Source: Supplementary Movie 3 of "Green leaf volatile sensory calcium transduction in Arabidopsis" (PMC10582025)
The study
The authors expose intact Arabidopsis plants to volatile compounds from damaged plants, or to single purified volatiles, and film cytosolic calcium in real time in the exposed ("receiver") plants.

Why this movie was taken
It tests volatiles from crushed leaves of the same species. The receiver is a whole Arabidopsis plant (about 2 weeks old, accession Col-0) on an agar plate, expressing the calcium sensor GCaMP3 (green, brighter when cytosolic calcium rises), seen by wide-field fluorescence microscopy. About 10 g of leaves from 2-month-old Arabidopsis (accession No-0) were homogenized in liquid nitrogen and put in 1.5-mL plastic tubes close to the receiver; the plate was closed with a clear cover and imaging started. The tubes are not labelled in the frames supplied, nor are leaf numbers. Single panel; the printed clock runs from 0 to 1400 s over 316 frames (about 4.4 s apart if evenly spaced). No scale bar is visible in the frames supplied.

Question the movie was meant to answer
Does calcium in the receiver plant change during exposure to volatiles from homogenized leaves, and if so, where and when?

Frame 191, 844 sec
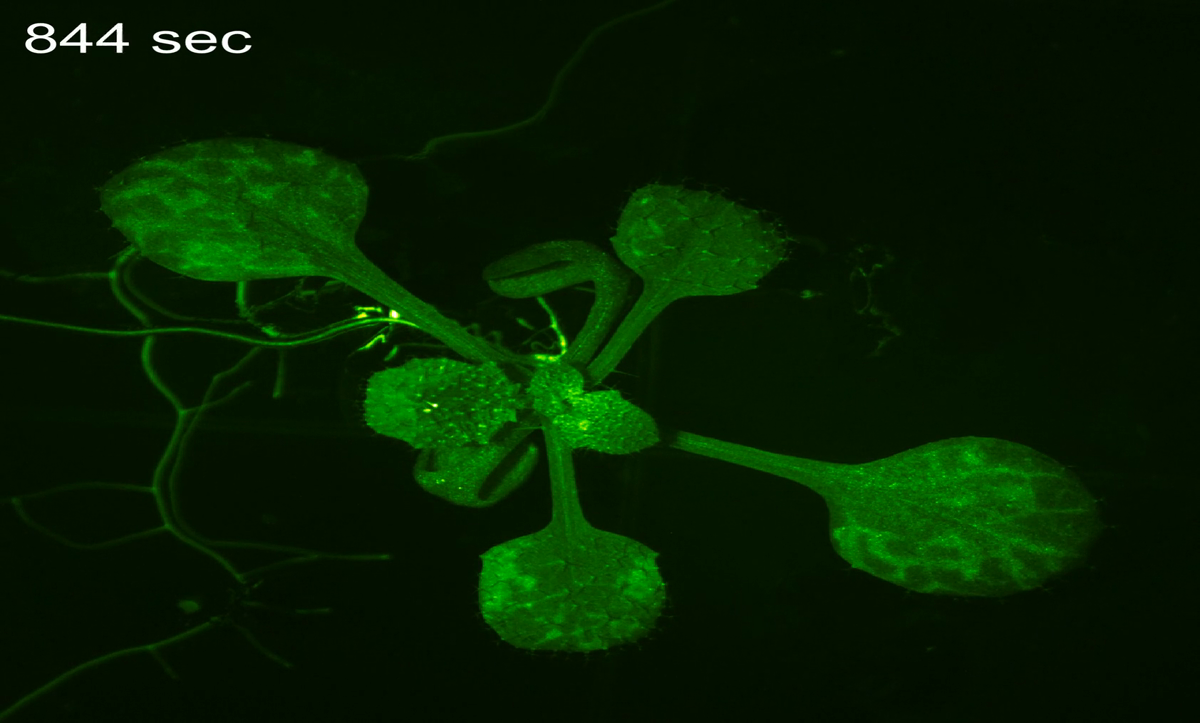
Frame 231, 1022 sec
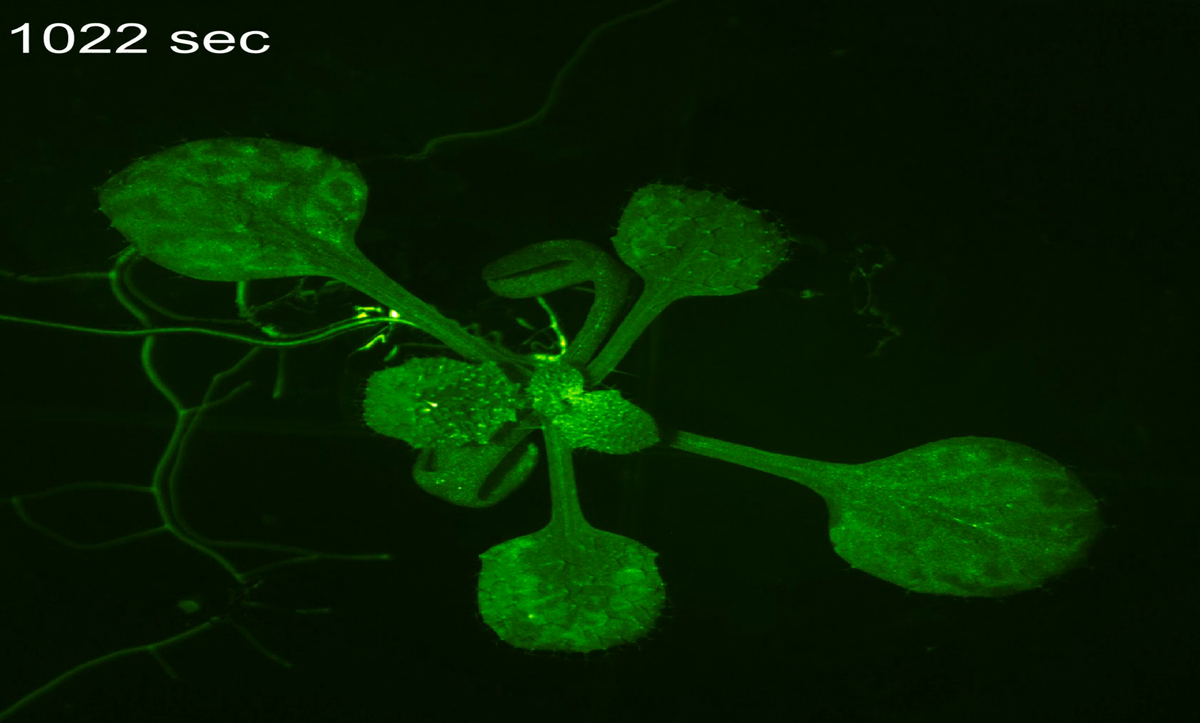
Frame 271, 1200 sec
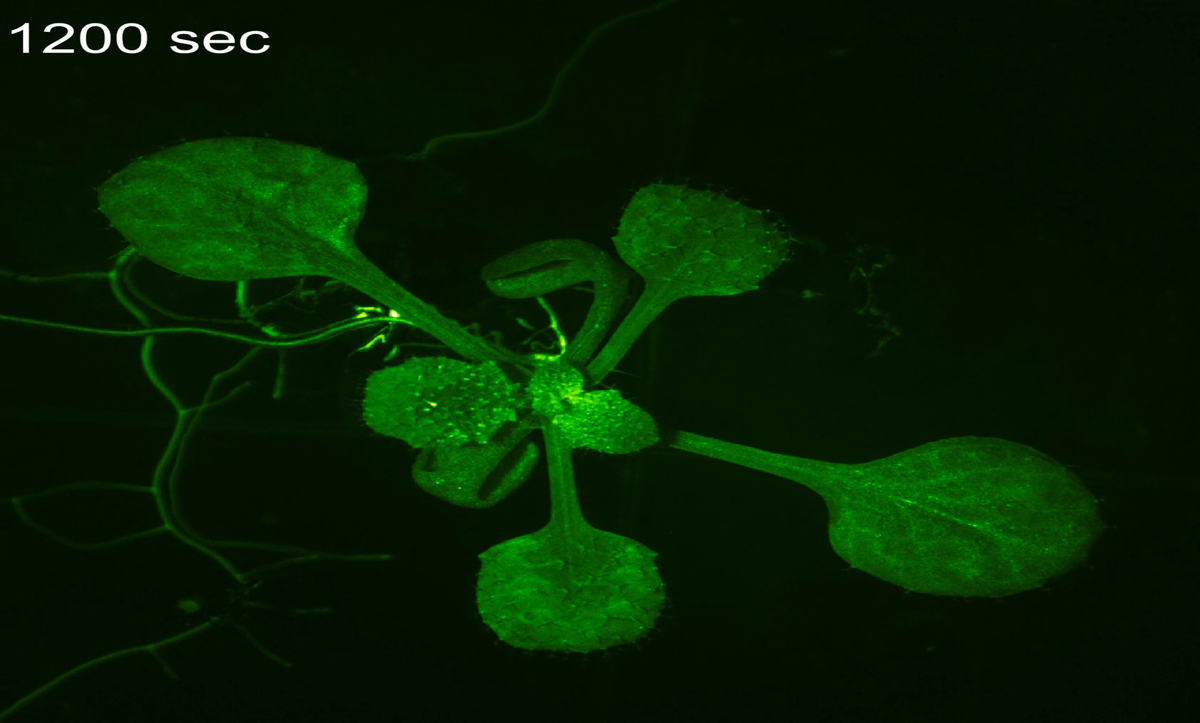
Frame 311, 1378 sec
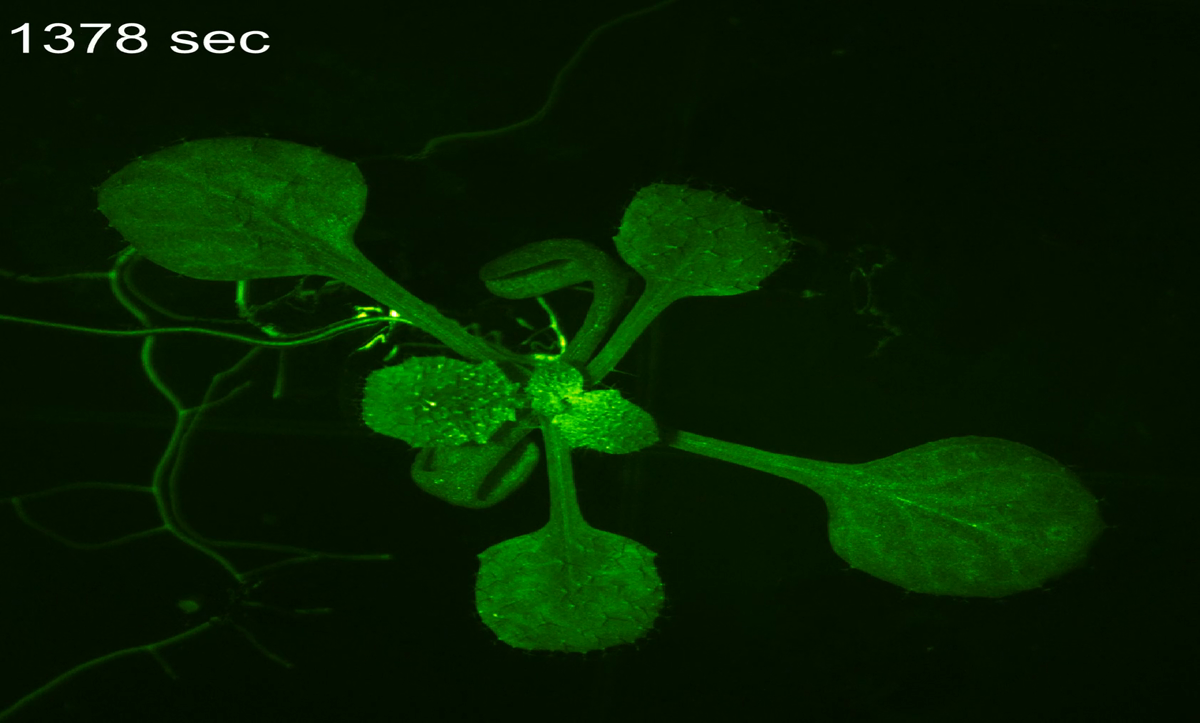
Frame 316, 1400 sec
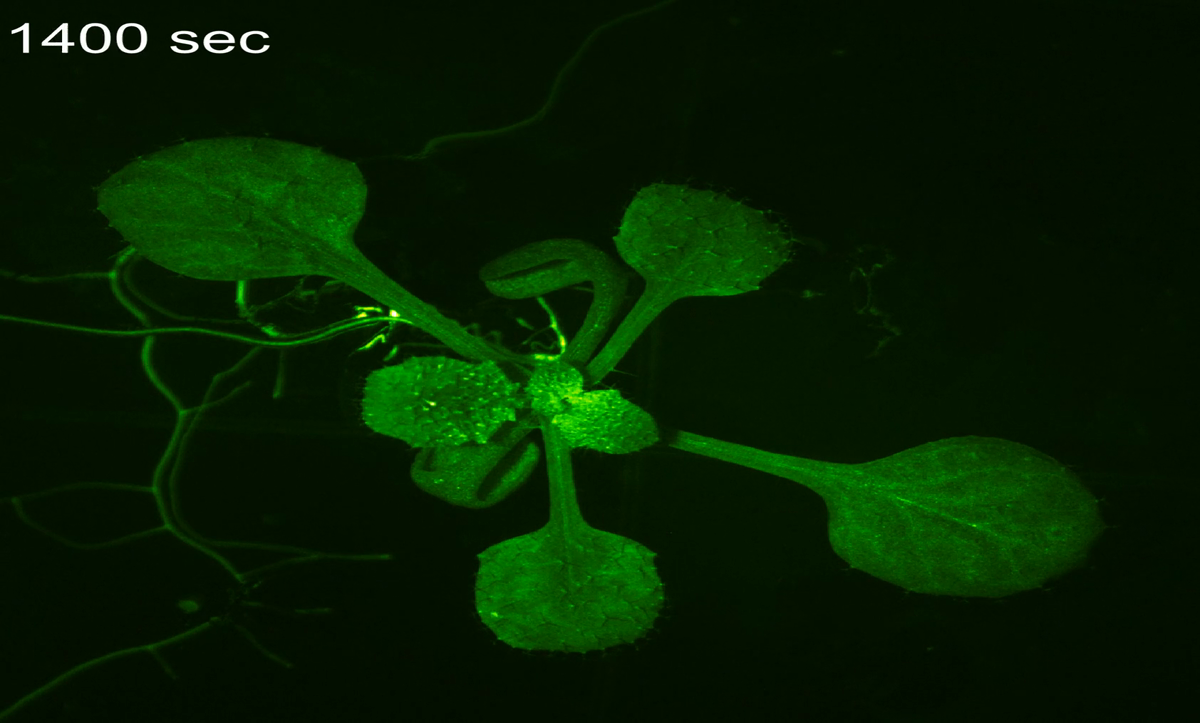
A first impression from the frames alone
Single compact foci open into outward-moving calcium rings inside an airborne response. Seen: in three separate leaves a compact GCaMP3 focus brightens, its centre dims first and a small ring widens and fades within roughly one to two minutes. Airborne entry alone should give patches set by exposure; a ring growing from a point implies that something passes from cell to cell or diffuses from one source cell. Established: amino acids leaking from wounded cells can drive local calcium waves. Inference: one stressed, dying or strongly stimulated cell releases a short-range signal, so the response combines a volatile trigger with small wound-like relays that stop by themselves.

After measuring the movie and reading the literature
Pinpoint calcium flashes open into small rings
In a plant exposed to vapours from crushed leaves, four single points in four leaves flashed with calcium and opened into rings a few hundred micrometres across that then faded, much like known touch and wound waves; what starts them, and whether the vapour does, is untested.

The tests that would settle the cause are missing: there is no clean-air movie, no cellular view of a source cell and no mutant. What follows is about what is seen.

Vapour from crushed leaves makes this plant respond mainly with broad calcium patches. Among 13 isolated compact flashes in the movie, four, in four leaves, open into rings: the reader's three and one more. The point brightens strongly over quiet surroundings, its centre fades first, and the brightest radius moves outward. A fifth keeps a bright core inside an outer shell, and a sixth is cut off by the end. The movie is stretched sideways; with the 5 mm bar of Fig. 2b, which shows this plant, the ovals are near circles reaching 230-330 um, with a crest at roughly 2-5 um/s. Three of the four contain no saturated pixels, and blur does not make a dark centre.

Some measurements go against a simple wave. Half-maximum times are irregular in two foci, linear fits win in three of five foci and square-law fits in two, and apparent diffusion coefficients exceed the published value for glutamate. The dying-cell idea is not supported: centres stay above their frame-1 brightness, and one site brightens twice.

Rings recur in 2 of 5 other movies, both with air blown from caterpillar-fed leaves. One of these stays bright for about 300 s, so fading in one to two minutes is not general. None is found with tomato homogenate, pure hexenal, or in the shielded part of the Movie 7 plant. I pasted real rings into those three movies, and the method found all 75 in each and recovered the ring shape in 71, 67 and 75. Absence under the strongest exposures therefore counts against the volatile as a general trigger, while the empty shielded plant is a single control.

The nearest known results, both opened, are wound and touch waves in leaves and waves from flicked trichomes. Touch-like stimulation by air or small leaf movements is a live rival, although three of the four centres show no visible structure beforehand.

The paper arrows a spot in Fig. 1b at the place of Movie 2's largest ring and shows one unmarked dot in Fig. 2b, but the text I read describes no ring. Its hpl1 control stills end at 800 s, about when rings begin here. What is new is the setting only: a known type of wave, seen in untouched leaves during volatile exposure, cause open.

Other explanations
1. Trichome or touch-type stimulation by airflow, slight leaf movement, cover closing or condensation: about 30%. For: same shape and speed range; both repeat movies used blown air; leaves drift slightly. Against: no air pump in this movie; C, D and E (3 of 4 ring foci) show no bright structure at the centre beforehand, though a dim trichome could be missed; B sits in a crowded hairy leaf and cannot be judged.
2. Background or handling events unrelated to the volatile: about 30%. For: no clean-air movie; no rings in stronger exposures. Against: 0 rings in the shielded part of Movie 7 in 1320 s with 75/75 test rings recovered (one plant); here none before about 780 s.
3. Volatile entering at one stoma and diffusing inward: about 15%. For: authors' stomatal route. Against: few, late sites in tissue that has already responded.
4. Neighbours firing independently with graded delay: about 10%. For: irregular half-times in B and D. Against: ordered crest in C and E.
5. Blur, saturation, drift or display: under 3%. A blurred flash does not give a dark centre with a later outer crest; C, D, E are unsaturated.
These are rivals about cause (1-3) and about spread (4-5), so they do not sum to one.

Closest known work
PMC9586480 (opened), nearest: wound- and touch-evoked radial calcium waves slowing with distance, GLR3.3-dependent for wounds. Same: travelling radial peak, similar speed. Differs: known deliberate stimulus, no volatile.
PMC8904797 (opened): concentric waves from flicked trichomes, 1.0 um/s, 2-week-old 35S:GCaMP3 seedlings. Same: ring from a point. Differs: trichome and touch known; none applied here.
PMC10582025 (source, opened): a spot arrowed in Fig. 1b, rings not described.
PMC12187931 (abstract only): laser-ablation waves in roots. PMC5614317 (abstract only): calcium during aphid feeding.
Left as new: only the setting, untouched leaves during volatile exposure, with the cause open.

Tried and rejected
Blur, drift, saturation, repeated frames as causes: rejected. Radius-time law: undecided. Lasting loss of fluorescence as sign of cell death: not found. A trichome at every focus: not found for C, D, E; ambiguous for A and B. Blindness as the reason for no rings in Movies 4, 5 and shielded Movie 7: largely rejected. Raw detector counts in other movies include clock, roots, apex and patch edges and were not used as rates; 11 Movie 2 candidates were inspected by eye, of 27 isolated ones.

